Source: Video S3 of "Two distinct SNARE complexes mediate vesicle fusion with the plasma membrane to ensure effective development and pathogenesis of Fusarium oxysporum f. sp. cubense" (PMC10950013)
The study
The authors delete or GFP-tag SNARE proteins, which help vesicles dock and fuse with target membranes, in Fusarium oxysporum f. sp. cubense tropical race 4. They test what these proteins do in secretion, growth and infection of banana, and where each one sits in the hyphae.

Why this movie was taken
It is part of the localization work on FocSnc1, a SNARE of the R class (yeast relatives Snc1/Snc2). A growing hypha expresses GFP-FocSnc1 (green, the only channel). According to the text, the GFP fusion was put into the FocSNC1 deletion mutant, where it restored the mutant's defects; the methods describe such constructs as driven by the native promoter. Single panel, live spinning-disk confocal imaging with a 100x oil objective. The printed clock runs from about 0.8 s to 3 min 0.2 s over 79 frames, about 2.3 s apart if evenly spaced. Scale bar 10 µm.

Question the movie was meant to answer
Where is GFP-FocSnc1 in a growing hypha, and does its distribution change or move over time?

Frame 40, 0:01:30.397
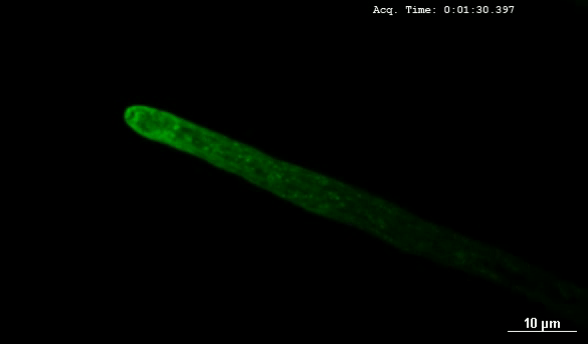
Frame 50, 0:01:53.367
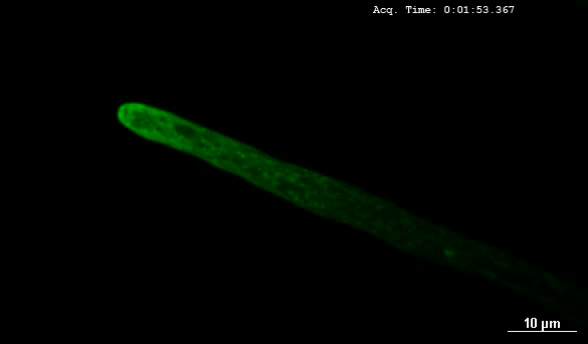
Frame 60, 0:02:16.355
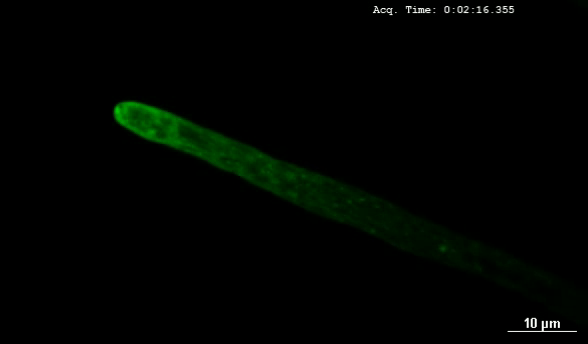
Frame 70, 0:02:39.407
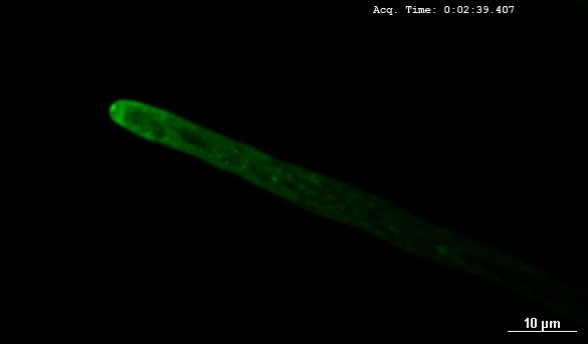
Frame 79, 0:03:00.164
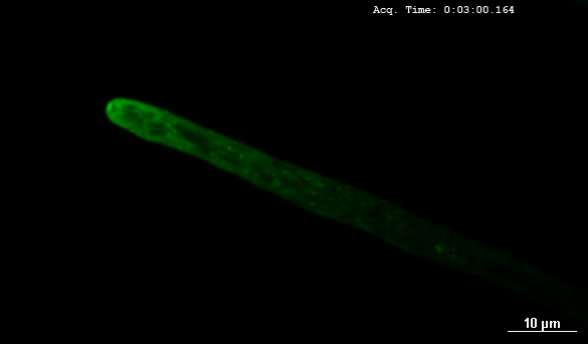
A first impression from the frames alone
The apex changes from a FocSnc1-poor core with a crescent behind it to a compact FocSnc1 spot as growth slows. In the frames, a small dim area backed by a FocSnc1 crescent dominates the tip while the hypha grows at about 3.5 µm/min. From about 2:00 a compact spot forms in front of it. The spot dips, peaks near 2:46 and is still the brightest point at the end, while growth holds near 1.6 µm/min. In a bleaching recording, a local rise in signal needs accumulation, compaction or a focus change. Inference: FocSnc1 carriers still arrive and dock but fuse or are retrieved more slowly, so a queue builds up. Alternatively, the Spitzenkörper region rearranges and FocSnc1 moves from its outer layer to the membrane-facing side. Either would make FocSnc1 position a readout of the balance between delivery and fusion. One hypha shows this once, so the link to growth speed is only a coincidence in time.

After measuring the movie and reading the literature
Fusion protein brightens a slowing hyphal tip
In the one hypha filmed, the vesicle-fusion protein FocSnc1 brightened at the very front of the tip around the time growth dropped to half speed; one hypha showing its partner FocSso1 changed in a similar but weaker way, and laser exposure could be behind both.

The decisive tests are missing: there is no low-light control, no z-stack, no second colour and no second FocSnc1 hypha. The one test of the speed link that could be run, correlation after removing slow trends, came out weak (-0.30).

A fungal hypha grows by fusing secretory vesicles at its tip. Early in this movie FocSnc1, the vesicle SNARE, outlines a small dark core at the apex: a thin front rim and a brighter band about 2 µm back. The paper's still image, Fig 6d, shows a similar dark apical spot in another tip.

The hypha then slows from 3.5-3.7 to 1.5-1.7 µm/min, with the best break at frame 43 (40-45). Around frames 47-57 the raw front signal climbs from 132 to 177 while the shank bleaches; front/shank goes from about 1.3 to 2.0 and later 2.4. From frame 49 it is the brightest point of the apical 10 µm in 31 of 31 frames. So the observation holds in this one hypha. The rim was there all along, and the band behind the core is not depleted during the rise. Which change came first is unresolved, since the front break spans 29-55, and raw brightness of the whole apical 2 µm never exceeds its starting value.

Focus alone is a poor explanation: at similar flank sharpness the front is twice as bright late as early. But sharpness recovers and apparent width rises as the patch grows, so some contribution remains. Probable codec keyframes fall at onset and peak; the rise continues between them.

In Video S2, one hypha with the membrane SNARE FocSso1 slows from 3.2 to 2.5 µm/min and gains a front cap, 0.94 to 1.56 times the shank. This is weaker support: the ratio starts rising before the speed break, the raw front only recovers to its starting level, and the cap correlates with sharpness (0.76). Both hyphae also received three minutes of light, which could cause slowing and capping together.

A queue of docked vesicles, reduced retrieval, or less dilution of membrane are all possible and untested. In Figure S12 the bleached apex refills within a minute, fast enough for any of them.

I found no mention of the change in the paper. Dependence of apical organisation on growth rate is known between hyphae of Botrytis; in Aspergillus, vesicles disperse when growth is blocked. A SNARE increase within one slowing hypha would be new, but n = 1 per protein cannot establish it.

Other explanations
Light exposure as common cause (about 25%; it could also cause the slowing above). For: 2 of 2 growing tips were filmed about 3 min at 2.3 s, bleached, slowed and gained a late front cap. Against: nothing direct.
Focus or tilt as sole cause (about 12%). For: sharpness recovers as the patch grows; front correlates 0.96 with apparent width here, and 0.76 with sharpness in Video S2. Against: equal sharpness at the start with a two-fold dimmer front; to fake 3.5 to 1.6 µm/min the tip would leave the plane at about 3 µm/min (my arithmetic), yet its edge stays sharp.
Unequal bleaching or refilling of the tip with unbleached protein (about 10%). For: shank nearly halves; the ratio drifts up from frame 1; raw FocSso1 front does not exceed its start. Against, for FocSnc1: raw front rises, within 1 µm.
Ordinary pulsing (about 8%). For: two large humps and an earlier episode at 37-41; pulses are known in Botrytis. Against: too few cycles; no convincing autocorrelation peak.
Reader's transfer from outer layer to membrane side: not supported. Rear/shank is 1.37, 1.49, 1.63 over frames 43-60, about 141, 136, 141 in raw units (product with shank), so no loss while the front rises. Raw rear did fall earlier (about 231 to 141), with bleaching, so a slow earlier transfer is not excluded.
Reader's fusion queue: untested; one colour does not separate docked from fused protein.

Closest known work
Nearest: PMC12704382 (opened), Botrytis, 13 hyphae with GFP-chitin synthase: compact round vesicle region in faster hyphae, crescent in slower; periodic pulses with a Spitzenkörper. It cites Köhli 2008 (Ashbya; not opened, not found by search) for growth-speed-dependent exocyst and polarisome organisation. Same: apical organisation varies with growth rate. Different: compared between hyphae, not within one over 3 min; not SNAREs; here FocSnc1 surrounds a dark core when fast. Left as new: a within-hypha SNARE increase at the front on slowing, n = 1 per protein.
PMC9882835 (opened), Aspergillus: RAB11 vesicles and speed fluctuate 10-20% without systematic cross-correlation; vesicles disperse when growth is blocked by obstacle, turgor loss or microtubule loss. Opposite sign to this movie.
PMC12069525 (opened), Trichoderma GFP-Snc1: vesicle delivery and fusion; no tip-speed relation in passages read.
PMC10252874 (opened), Snc1 review: Aspergillus oryzae orthologue mostly at the Spitzenkörper, gathering at PM when endocytosis is defective, so reduced retrieval is an alternative.
PMC9410047, PMC8546852, PMC3697460, PMC4502456: search openings only.

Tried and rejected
Cross-correlation of spot and speed at ±15 frames: trend-dominated, differenced values flip sign between neighbouring lags. Autocorrelation for pulses: no convincing peak in either movie. Roundness as in the Botrytis paper: captured the rear crescent, unusable. Front break in Video S2 is unconstrained (9-70), so no lead or lag is claimed. First two cropped views missed the tip; redone in a check. My earlier wording that the front rise follows the slowing is withdrawn, because the break intervals overlap; so is the statement that the rear band is late as strong as ever, true only relative to the shank.

